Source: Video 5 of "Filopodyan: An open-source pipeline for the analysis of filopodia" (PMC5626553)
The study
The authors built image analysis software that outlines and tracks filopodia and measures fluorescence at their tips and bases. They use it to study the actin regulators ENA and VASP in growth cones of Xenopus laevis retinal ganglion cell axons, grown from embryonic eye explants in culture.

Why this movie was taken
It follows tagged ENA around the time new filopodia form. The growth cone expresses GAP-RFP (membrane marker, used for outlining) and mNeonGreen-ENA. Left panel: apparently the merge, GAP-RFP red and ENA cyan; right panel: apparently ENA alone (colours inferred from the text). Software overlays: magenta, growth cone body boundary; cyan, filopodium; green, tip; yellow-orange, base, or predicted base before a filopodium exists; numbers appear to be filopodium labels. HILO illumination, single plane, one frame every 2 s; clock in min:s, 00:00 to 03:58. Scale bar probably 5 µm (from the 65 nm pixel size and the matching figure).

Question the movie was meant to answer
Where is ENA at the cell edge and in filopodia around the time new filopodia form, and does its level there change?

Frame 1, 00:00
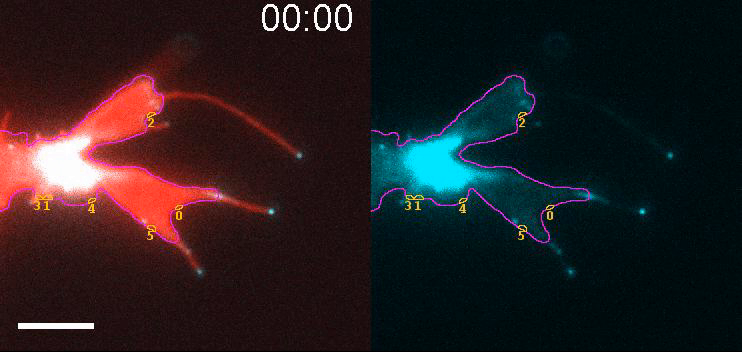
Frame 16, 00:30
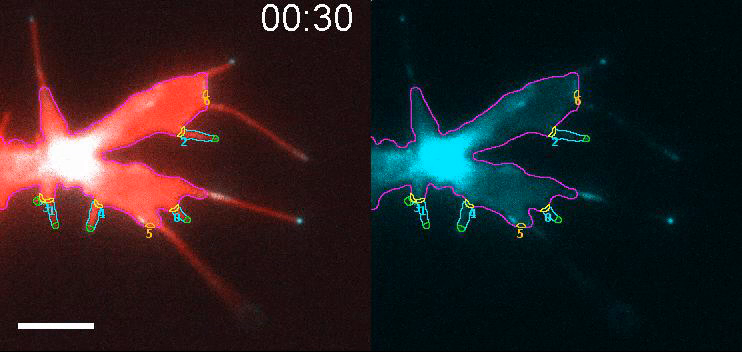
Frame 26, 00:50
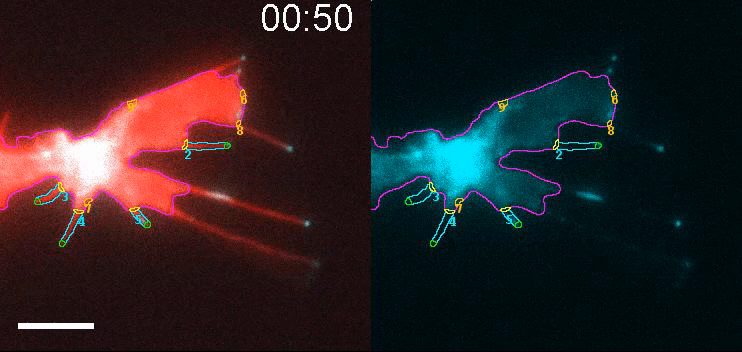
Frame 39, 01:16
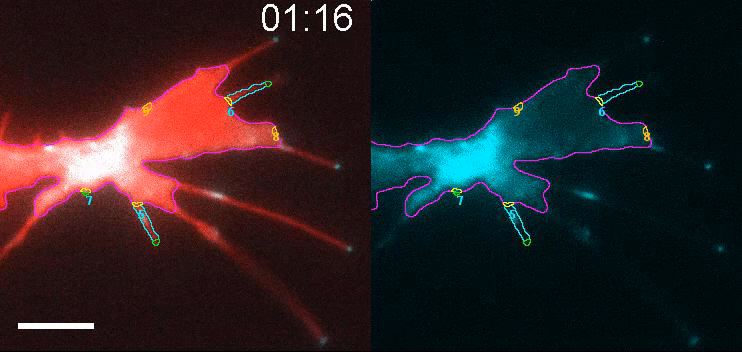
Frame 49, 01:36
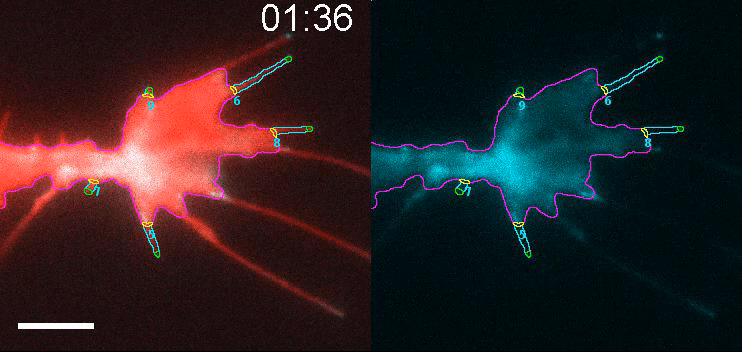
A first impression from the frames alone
The ENA patch that precedes filopodium 5 may stay at one substrate position and become its root rather than its tip. Seen: the edge patch at site 5 (00:00-00:40), a faint spot inside filopodium 5's shaft (about 01:00-01:14), the patch beside site 10 (about 02:02-02:42) and an ENA focus at the same root near the end all fall at nearly the same place in the fixed close-up, while the edge withdraws and re-spreads across it. Inference: if these are one object, the clearest 'ENA first' case in this movie is an anchored root or adhesion exposed partly by edge withdrawal, not ENA carried out on a growing tip. ENA presence at the future base would then need two classes, moving tip precursors and fixed root foci. Continuity is weakest between 00:46 and 01:28, where the outline covers the faint spot.

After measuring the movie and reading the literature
A fixed ENA spot becomes a filopodium's root
In one filopodium of one nerve growth cone, a bright spot of the actin regulator ENA at the cell edge stayed almost in place while the edge pulled back past it, so it ended up in the new filopodium's shaft and then its root rather than riding out on the tip.

The claim that survives rests on 1 of 1 testable site, one filopodium in one growth cone. The tests that would settle its cause, an adhesion marker and a count across filopodia, cannot be run here.

Filopodium 5 does not start as a spike pushed out from the edge. An ENA spot sits at the lower lobe edge from the first frame and, over frames 11-22, scatters by only about 0.07 um. At birth the tip marker hardly moves for 16 s while the base marker withdraws about 18 px, 1.2 um. The finger is mainly uncovered. In an overlay-masked kymograph fixed to the image, the ENA band stays at y 214-223 while the base passes on one side and the tip later leaves on the other. In frames 35-39 it is roughly three times brighter than most of the distal shaft, with a smaller change in membrane marker; four other shafts show nothing comparable.

Some measurements do not agree. The spot dims in frames 28-31 and 40-41. In Video 9 an automatic centroid creeps outward by several pixels, about half as far as the tip, and ENA is not clearly enriched over membrane; labels and display stretching make that test poor, but it is not support. Many frames are heavily covered by overlays. At frames 99-105 no clear band is seen, so the final focus may be another object.

Video 9 matches this same filopodium with a 19-frame offset, and its captioned companion Fig. 5F shows, free of overlays, a bright focus near the base from 10 s to beyond 74 s while the tip extends. This fills part of the gap. The authors use it to show movement without tip ENA; their Fig. 4C example shows the opposite arrangement, ENA leaving with the tip. They report nonprotrusive births, but the passages I read do not discuss a retained focus.

A small adhesion holding ENA is the likeliest explanation, but that is inference. Splitting of an initiation complex or rebuilding at one place remain open. The nearest opened work is on fibroblast shaft adhesions that survive lamellipodial cycles; vinculin at filopodial roots is similar. What remains new is one ENA example followed through birth, and a caution, not a rule, that ENA seen before birth need not become tip ENA. No independent repeat was found, and other movies were not measured for one.

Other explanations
(a) ENA carried by the tip: tip and spot are about 24 px (1.6 um) apart by frame 36. For: they lie within 0.3-0.5 um at frames 20-28 and the Video 9 centroid drifts outward. 0.1.
(b) Splitting, part staying and part leaving: TOCA-1, not ENA, leaves the base in 41% of forming filopodia in this system. Tip ENA falls after birth and recovers near 55 s in Fig. 5G. Not excluded; 0.2.
(c) Repeated assembly at one favoured place: the dimming in frames 28-31 and masked intervals allow it; 0.25 early, 0.6 after frame 105.
(d) More membrane or volume at the spot: Video 5 ENA rises about 3x with smaller RFP change, but Video 9 does not separate the two; 0.12.
(e) Label bleed: spot precedes any outline and appears without overlays in Fig. 5F; 0.03.
(f) Drift: the spindle's y is stable at 194-195, its x within about 5 px; too small to explain the base and tip moving away in opposite directions; 0.02.
Rivals (b) and (c) can coexist with a fixed focus.

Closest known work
Nearest opened: PMC4167701 (passages). beta3-integrin shaft adhesions in fibroblasts are overrun and matured by lamellipodial advance and retraction; its introduction says shaft adhesions recruit VASP. Same geometry; other cell and marker, and it starts from existing filopodia.
PMC5651867 (passages): in COS7 cells vinculin gathers at the edge before filopodia and is not promptly moved to the tip. Same logic; other proteins.
PMC11006392 (passages): same RGC system; ENA and TOCA-1 puncta at bases, shafts and tips in fixed cells; TOCA-1 leaves bases.
PMC5626553: the source, pictures this focus in Fig. 5F without comment.
Steketee and Tosney basal adhesions: recalled only, not found, a lead.
Left as new: one ENA focus followed from before birth, through exposure by edge withdrawal, into the shaft and probably the root.

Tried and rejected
Simple centroid tracking locked onto labels; a better mask still failed in frames 23-34 and 41-64. Video 9 kymograph saturates at the root (which also ended in an error). Video 9 centroids include label pixels, and base fits jump after frame 39; they are reported above as adverse but low-quality. By-eye montages could not classify other sites, and Video 6 showed no clear fixed root focus. The idea that the late focus (frame 107 on) is the same object was not upheld.

